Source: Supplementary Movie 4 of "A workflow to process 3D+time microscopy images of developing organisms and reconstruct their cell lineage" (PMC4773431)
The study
The authors build software that detects nuclei, segments shapes and tracks cells in time-lapse 3D images of live zebrafish, ascidian and sea urchin embryos, and a viewer (Mov-IT) to display and check the output.

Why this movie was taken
It displays the computed reconstruction of one wild-type zebrafish embryo, not raw fluorescence. Nuclei (H2B-mCherry) and membranes (eGFP-HRAS) were labelled by mRNA injection and imaged by two-photon microscopy. Each cube is a detected nucleus; lines are its path over the next time steps. Colour gives cell velocity, blue (0) through gray to red (3 µm/min). Single panel: viewed first from outside at the animal pole, later from inside the blastoderm; labels state view and stage. Only part of the embryo was imaged. The clock runs from 4.19 to 10.85 hpf (sphere to 1-somite stage). The data set is probably Dr1 (67 s per step, field 700 × 700 × 142 µm). No scale bar is visible in the first and last frames.

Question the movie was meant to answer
Where are the detected cells over this period, and how fast and in which directions do they move?

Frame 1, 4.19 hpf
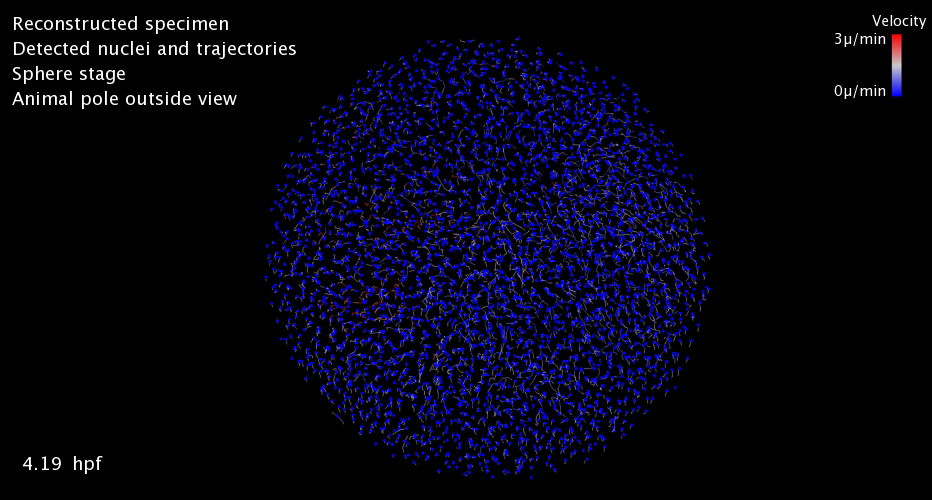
The subject is the zebrafish blastoderm, a cap of embryonic cells on a large yolk cell, seen from the animal pole. From other work, a thin epithelial enveloping layer covers loosely packed, motile deep cells, and the yolk syncytial layer lies beneath them. Around now the yolk domes upward, the enveloping layer actively expands [PMC5364273] and deep cells intercalate radially, without a bias toward the surface [PMC3744077], so the blastoderm thins and begins spreading over the yolk (epiboly). Later, Nodal and BMP signalling help pattern the germ layers and guide internalization and convergence toward the dorsal axis. The reconstruction follows H2B-mCherry nuclei to ask when local jostling becomes directed tissue flow.

At sphere stage, detected nuclei fill the imaged cap fairly evenly, with no embryonic axis apparent. The cells' upcoming paths are short, often bent and variously oriented, although neighbours run roughly parallel in places. That suggests mostly local rearrangement, with perhaps the first patches of coordinated movement; radial intercalation would be foreshortened in this view. Most paths fall at low to middle speeds, roughly 1–2 µm/min. The few faster segments could be separating daughter nuclei or tracking errors. The nuclei themselves all read near zero, probably because the first time point has no earlier position, so they do not show that the cells are still.

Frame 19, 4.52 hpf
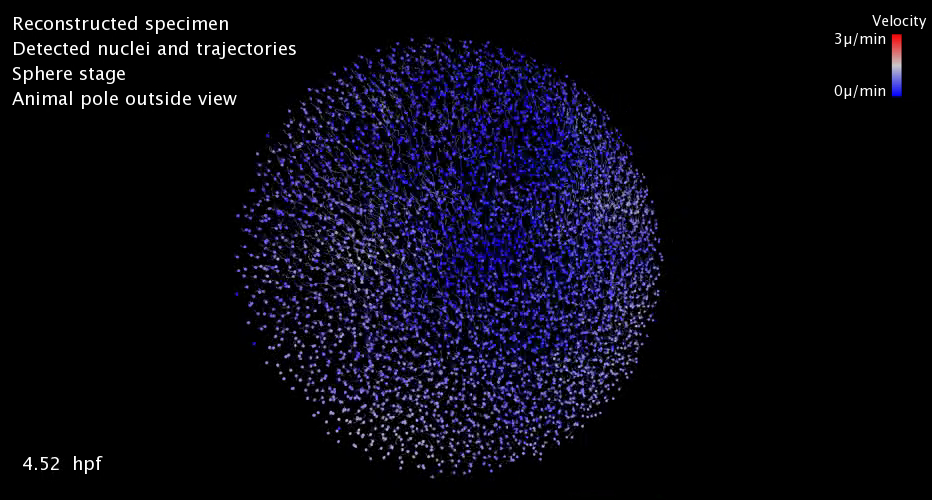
The deep cells burst into fast movement and then settle into slower, regionally coordinated motion. At 4.21 hpf nuclei across most of the cap read about 1.3 µm/min, with scattered patches on one side reaching 2–2.5; by 4.24 the typical cell is below 1 and only one small patch stays fast. Those patches could be groups of dividing cells or unreliable tracking at the first steps. The earlier near-zero reading was therefore a first-frame effect. Speed recovers slightly across a broad sector until about 4.30 hpf, then falls, leaving slow cells (about 0.5 µm/min or less) across the centre and toward one edge of the imaged cap, with faster cells on the flanks. Neighbouring paths are now straighter and more parallel.

A slow centre with faster flanks is what a spreading cap would produce, so this probably reflects doming and early epiboly, which in other work is triggered by expansion of the enveloping layer together with radial intercalation of deep cells [PMC5364273]. In the raw recording of the same embryo, cells move outward from the centre at about 0.6–0.8 µm/min, but the whole sheet also shifts back and forth between time steps, which distorts the pattern. The sideways shift and crowding at one edge look like a tilted viewpoint, so they are not evidence of convergence.

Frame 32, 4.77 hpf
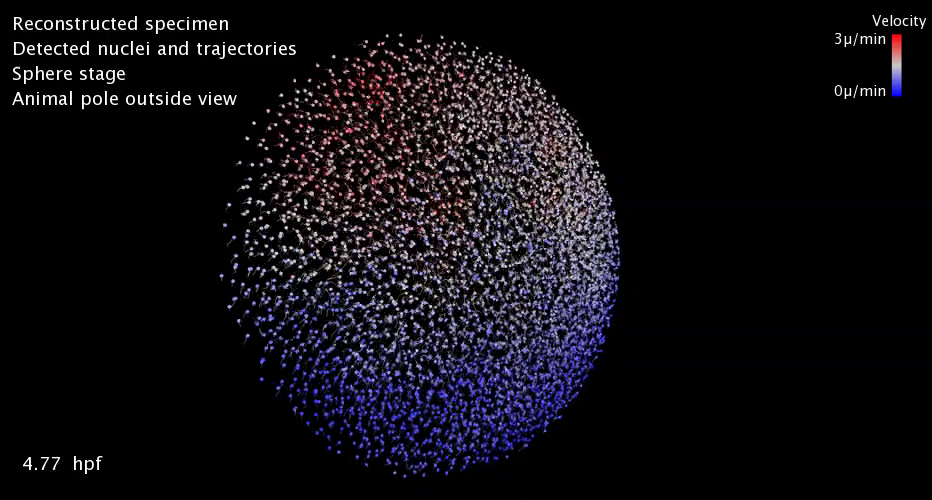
The deep cells now move with a speed gradient across the whole cap. From about 4.56 hpf, speed rises first on one flank, then across that half of the blastoderm, reaching about 2 µm/min by 4.77 hpf. Meanwhile the slowest cells, initially central, are found progressively closer to the opposite edge of the imaged cap, where they still read about 0.5 µm/min. Neighbours share similar speeds, with no sharp boundary between fast and slow tissue, so a collective displacement fits better than many cells independently becoming motile.

This weakens the earlier reading of the slow centre as a signature of symmetrical spreading. A still region that travels across the cap is what spreading would give if a drift or roll of the whole embryo were added to it, and in the raw recording of the same embryo the whole sheet does shift one way throughout this interval. Uneven doming, as the yolk pushes up faster beneath one side, could still contribute. The dorsal side cannot be identified yet, so the gradient should not be read as an embryonic axis.

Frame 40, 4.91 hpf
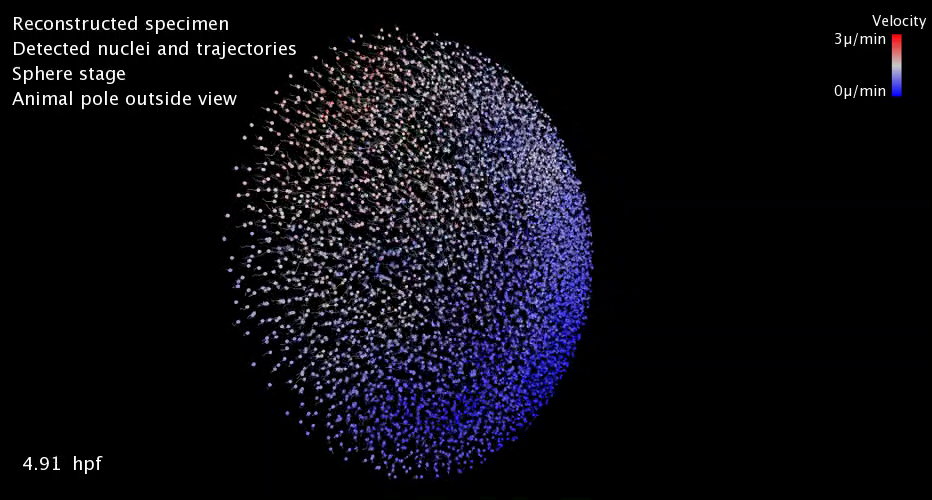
The blastoderm passes through a brief surge of collective movement, then slows and changes direction. Deep cells on the fast flank speed up together to roughly 2.5 µm/min, peaking near 4.82 hpf, and most fall to about 1.5–1.7 µm/min by 4.90. Meanwhile the slowest cells, under 0.5 µm/min, extend from one edge of the imaged cap along the neighbouring, crowded one. Near the peak, paths across much of the cap are aligned; by 4.91 many have swung by a large angle.

Thousands of cells speeding up, slowing and turning within minutes, with no boundary between them, is hard to explain by radial intercalation, in which cells exchange neighbours individually. This strengthens the case for a roll or drift of the whole embryo, its still point shifting as the direction changes; in the raw recording of the same embryo the whole sheet reverses its shift at this time. Doming and epiboly continue underneath, with cells there also moving outward at nearly 1 µm/min. The increased crowding at one edge still fits a tilting viewpoint, not convergence.

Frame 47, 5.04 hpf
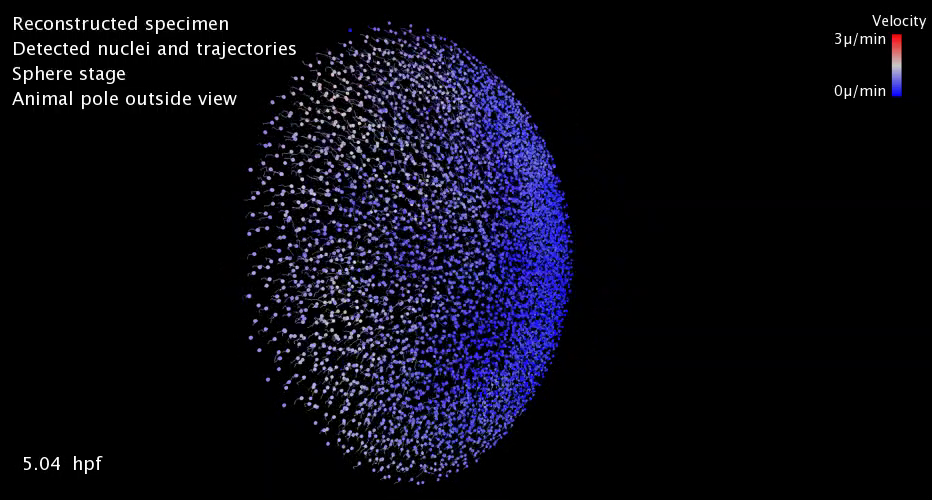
The blastoderm is settling after its surge. Deep cells on the fast flank drop from about 1.7 µm/min to mostly 1–1.3 by 5.01 hpf, and much of the cap slows with them. The slowdown is uneven, though: cells in the previously slow sector begin to speed up to about 1 µm/min as the slowest zone shifts along the crowded edge and slightly inward. By 5.04 hpf, cells on the side opposite that edge keep about 1–1.3 µm/min, giving a smooth gradient across the cap.

The fading surge and migrating still zone again fit a whole-embryo roll or drift dying away and leaving more of the slower spreading of early epiboly visible. In the raw recording of the same embryo, the shift of the whole sheet falls to a few tenths of a µm/min by 5.01–5.08 hpf, while cells keep moving outward at about 0.9. With the viewpoint still tilting, the crowded edge where the slow cells lie may be the dome seen edge-on, possibly near its apex. The cells show no clear internalization or convergence.

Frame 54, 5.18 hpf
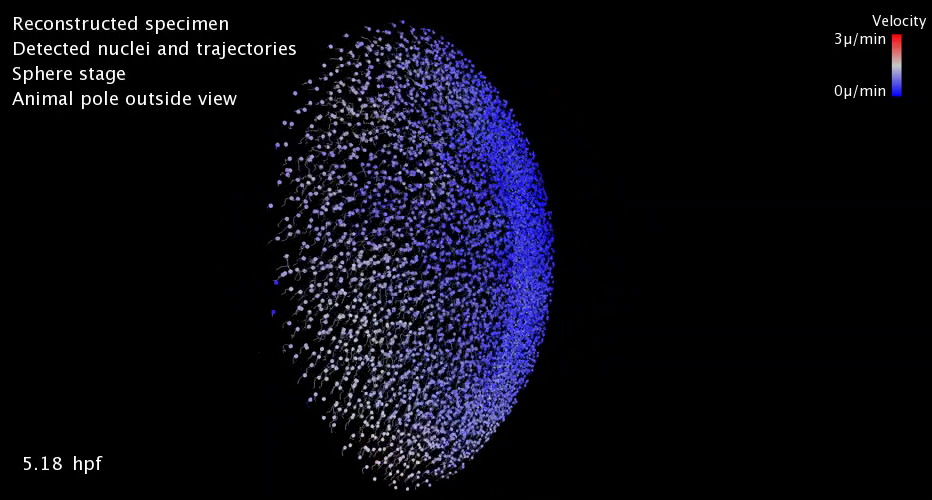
The blastoderm spreads on, but its speed gradient turns. Deep cells on one flank and along the neighbouring end of the cap speed up, many reaching about 1.5 µm/min by 5.18 hpf. The slowest cells, well under 0.5 µm/min, shift along the crowded edge toward the opposite end. Neighbouring paths in the faster region become strongly parallel, so these cells are travelling together.

The shifting still zone suggests that a weak whole-embryo drift persists and changes direction, but spreading is now the larger part of the motion. In the raw recording of the same embryo, cells move away from the centre on all sides at about 0.9–1 µm/min, while the net shift of the sheet stays below about 0.5. The slow crowded edge and the faster flank therefore mostly reflect epiboly, with cells travelling faster the farther they lie from the animal pole. Radial intercalation probably continues within the sheet but cannot be seen here.

A few isolated near-zero nuclei at the sparse edge lie among moving neighbours. They are probably newly detected cells with no earlier position, perhaps entering the imaged volume, and not cells that stopped.

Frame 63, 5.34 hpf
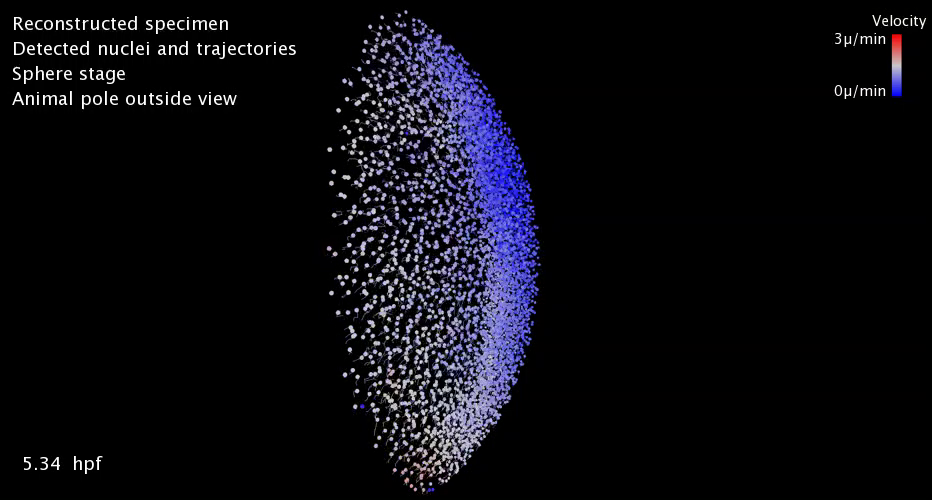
The blastoderm briefly takes on a more balanced speed pattern, then loses it as drift returns. From 5.19 to 5.29 hpf, deep cells across the sparse side move at about 1–1.5 µm/min, while the slowest, around 0.5 µm/min or less, lie midway along the crowded edge, with faster cells toward both ends. If that edge contains the dome's apex, this is what epiboly would give, with cells travelling faster the farther they lie from the animal pole. A roll could still mimic it.

By 5.34 hpf, the still zone has shifted toward one end, and cells at the other reach about 1.5 µm/min, a few approaching 2. So quick and collective a change again suggests whole-embryo motion added to spreading. The narrowing outline fits further viewpoint tilt, not convergence.

Isolated near-zero nuclei keep appearing at different places along the sparse edge without lasting, which supports new detections, not stalled cells.

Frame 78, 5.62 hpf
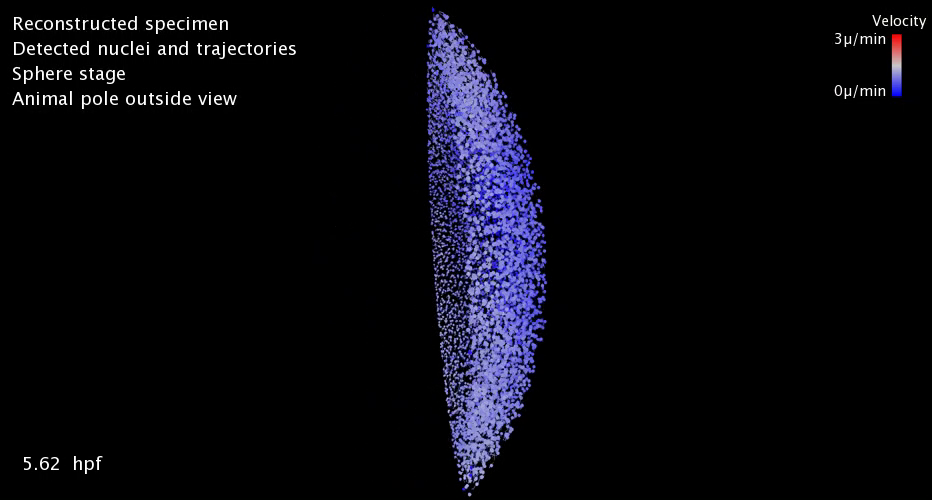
The blastoderm is slowing and settling into a more symmetrical speed pattern. Deep cells toward one end dip in speed, rise again to about 1.5 µm/min near 5.44 hpf, then decline to about 1 by 5.62. Cells toward both ends now move at similar speeds, while the slowest, about 0.5 µm/min, lie mostly near the dome's middle. Spreading away from the animal pole gives this pattern, and the raw recording of the same embryo supports it: cells there move outward on all sides at about 1 µm/min, faster than at sphere stage, with only a weak net shift. Epiboly therefore dominates as the whole-embryo drift fades.

The cap turns edge-on, then begins to expose its inner side, which confirms that the crowded edge contained the dome's apex. Its opposite rim is straight and planar, probably the depth limit of imaging, so the blastoderm margin itself is not shown. The shrinking outline is therefore not tissue thinning. By standard timing, 5.6 hpf is already past sphere, so the label probably just marks where the stage began; internalization is not visible.

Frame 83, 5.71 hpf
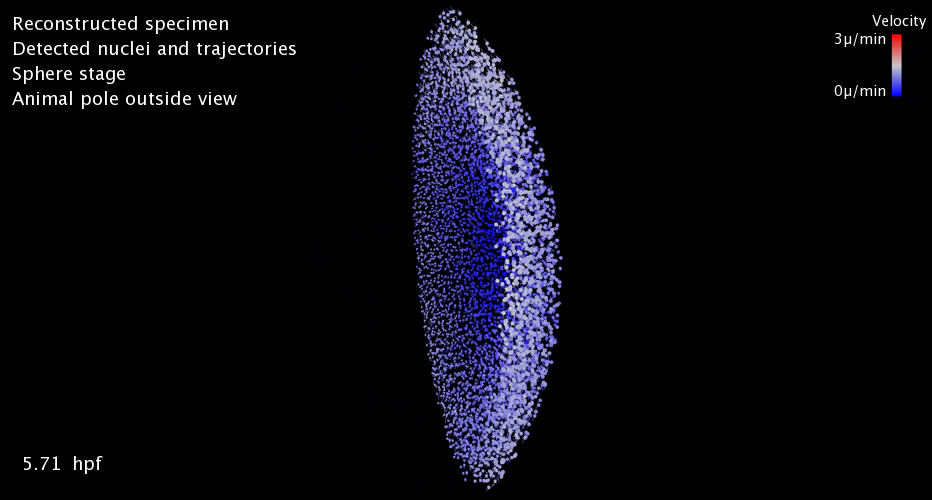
The blastoderm's speed pattern becomes a slow centre ringed by faster cells as its inner face comes into view. Deep cells on the near side rise from about 1 µm/min or less to 1–1.5 µm/min by 5.71 hpf, starting near one end at about 5.66 and then extending along the rim. The slowest cells, below 0.5 µm/min, now show on the dome's inner face, and speed climbs smoothly from them toward the far rim and both ends. This is what spreading from the animal pole should give, and in the raw recording of the same embryo cells do move outward on all sides at about 1 µm/min, with a smaller net shift. The dome's outer edge now shows faster cells than at 5.62, but the turning view has brought different cells, farther from the apex, to that edge, so this alone does not mean that the still zone moved.

The abrupt slow–fast line is the near wall overlapping the deeper far wall, not a tissue boundary; likewise, smaller far nuclei probably reflect perspective, not a separate cell layer. The cells show no recognizable internalization.

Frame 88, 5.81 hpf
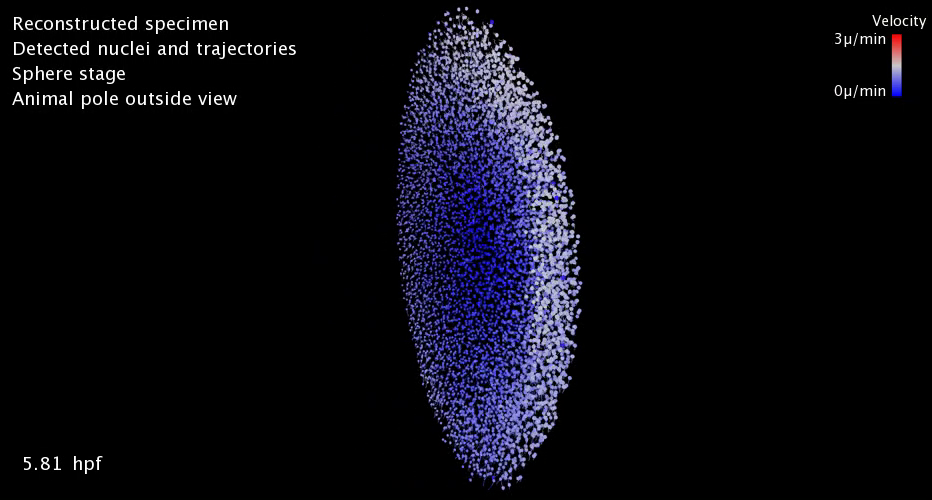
The blastoderm keeps a slow centre ringed by faster cells, while the whole sheet speeds up and slows within single time steps. Deep cells on the near side fall to about 1 µm/min by 5.73 hpf, so the rise at 5.71 was a brief fluctuation. At 5.79 hpf one end of the cap jumps to about 1.5 µm/min and the slowest zone shifts toward the other end. By 5.81 that end has eased, the near side is more evenly fast, and the still zone is back near the middle of the inner face.

The still zone moves away from the fast end and then returns, as expected if brief whole-embryo shifts (or small positioning errors) add to steadier spreading. The slow centre persists through these shifts, as ongoing epiboly would give. Isolated near-zero nuclei at the near rim again look like new detections. Internalization cannot be recognized from the nuclei here, but the authors' own labelling of this embryo marks the first hypoblast cells inside the imaged volume from about 5.7–5.8 hpf, a few cells near one end of the cap. Gastrulation has therefore probably begun, even though these cells do not yet move differently from their neighbours.

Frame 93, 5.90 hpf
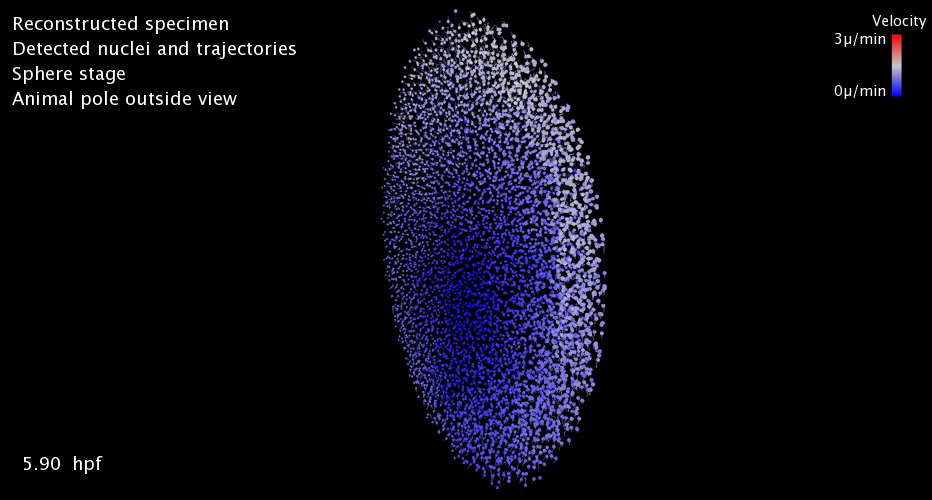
The blastoderm's speed pattern tips toward one end and this time stays tipped for several time steps. Deep cells on the near side ease to about 1 µm/min at 5.83 hpf. Cells at one end then speed up to about 1.5 µm/min near 5.86, and this rise spreads along the near rim. By 5.90 most of these cells have slowed again, but the slowest zone, below 0.5 µm/min, remains displaced toward the opposite end.

Speed still grades smoothly between neighbours, so this looks like a drift or roll of the whole embryo added to spreading, although uneven epiboly could contribute. The few paths visible beyond the near rim seem to run along it, which raises the question whether the embryo is turning about its animal–vegetal axis instead of spreading. The raw recording of the same embryo answers this: cells move mainly outward, at about 0.8–0.9 µm/min, with only a slight turning component of about 0.1–0.2. The slow centre is therefore mostly the animal pole of a spreading sheet. By standard timing the germ ring should be forming, but no internalizing layer can be recognized here.

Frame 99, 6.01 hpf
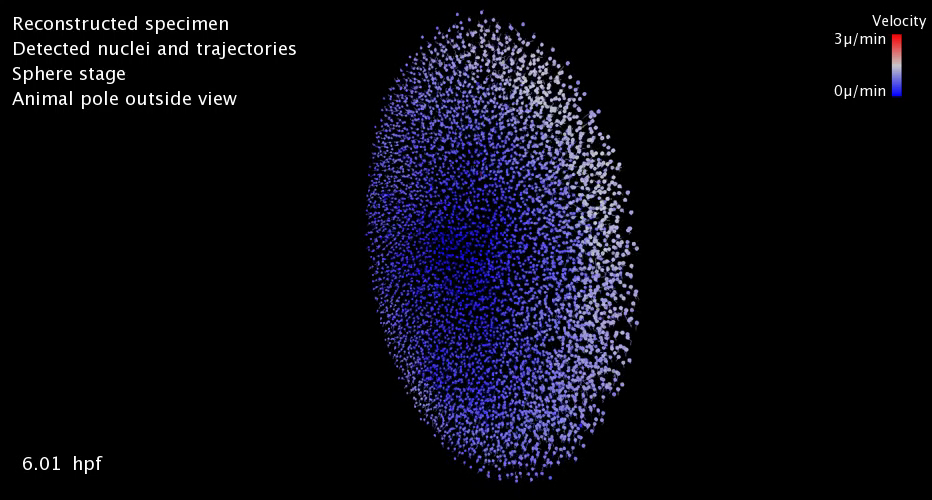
The blastoderm regains its slow centre, and this time holds it for several time steps. The slowest deep cells, below 0.5 µm/min, lie toward one end at 5.90 hpf, are back near the middle of the inner face by about 5.94, and stay close to there through 6.01. The tip at 5.90 was therefore another passing shift, probably a whole-embryo movement.

Cells on the two sides do not move equally. Those along the near rim keep about 1–1.3 µm/min, fastest toward one end, while far-wall cells mostly ease below 1 µm/min. Spreading from the animal pole supplies the slow centre. In the raw recording of the same embryo, the net shift of the sheet is now only about 0.1 µm/min, so uneven epiboly is a likelier cause of the difference than drift. The widening outline is the viewpoint opening onto the inner face, not tissue expansion.

By standard timing, 6 hpf is shield stage, but no cells gather into a recognizable thickening here. In the authors' labelling of this embryo, a few tens of hypoblast cells already lie toward one end of the cap; they move no faster than the epiblast around them, so speed does not yet reveal them.

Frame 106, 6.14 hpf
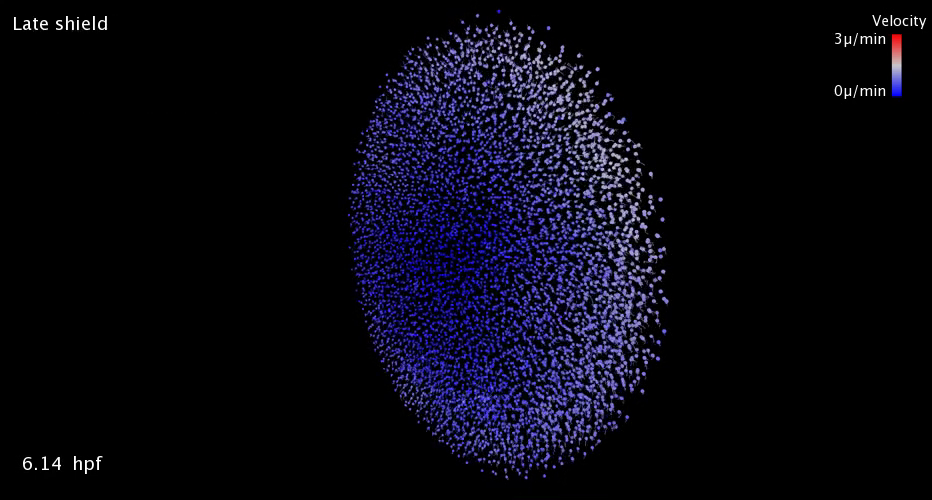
The blastoderm is now labelled late shield, and its cells keep the slow centre with only small shifts. The label changes at 6.11 hpf, close to standard timing. Deep cells along the near rim still move at about 1–1.3 µm/min, fastest toward one end, but the fast band narrows. The slowest cells, below 0.5 µm/min, stay near the middle until about 6.09 and by 6.14 extend toward the far wall.

In other work, shield-stage cells internalize at the margin and converge dorsally, while epiboly briefly pauses. The spreading here is indeed weakening: in the raw recording of the same embryo, outward speed falls from a peak of about 1.1 µm/min near 5.4 hpf to about 0.65 by 6.1. No shield is visible as a patch of fast or crowded nuclei, but this does not mean that gastrulation has not begun. The authors' labelling of this embryo shows a growing group of hypoblast cells within the imaged volume, toward one end of the cap, which makes that end the likely dorsal side.

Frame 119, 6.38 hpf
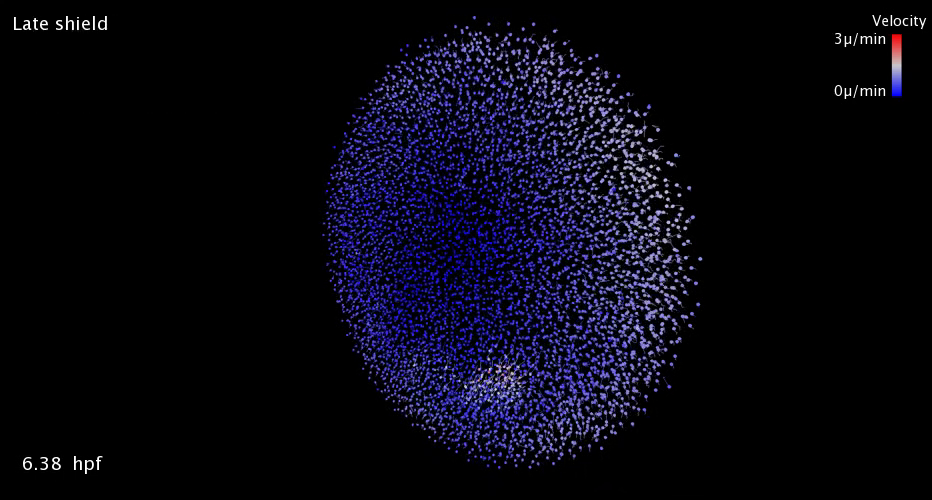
The deep cells now include a local population moving on its own, the first strong sign of gastrulation here. On the inner face, between the slow centre and one end of the cap, a compact patch of nuclei becomes distinct by about 6.22–6.27 hpf and accelerates to roughly 1.1–1.4 µm/min by 6.38, while the cells between it and the slow centre stay near 0.5. Its upcoming paths are aligned and point mostly toward the slow centre, near the presumed animal pole.

Whole-embryo drift cannot give so sharp a local difference, and tracking error or a burst of divisions would be unlikely to persist with a shared direction. These cells coincide with the group that the authors label as hypoblast in this embryo. They are probably prechordal plate progenitors, which in other work migrate from the shield toward the animal pole beneath the epiblast, at 2–3 µm/min once under way [PMC6365057]. This side is then dorsal. Their internalization itself is not visible.

Elsewhere, the slow centre and faster near rim persist.

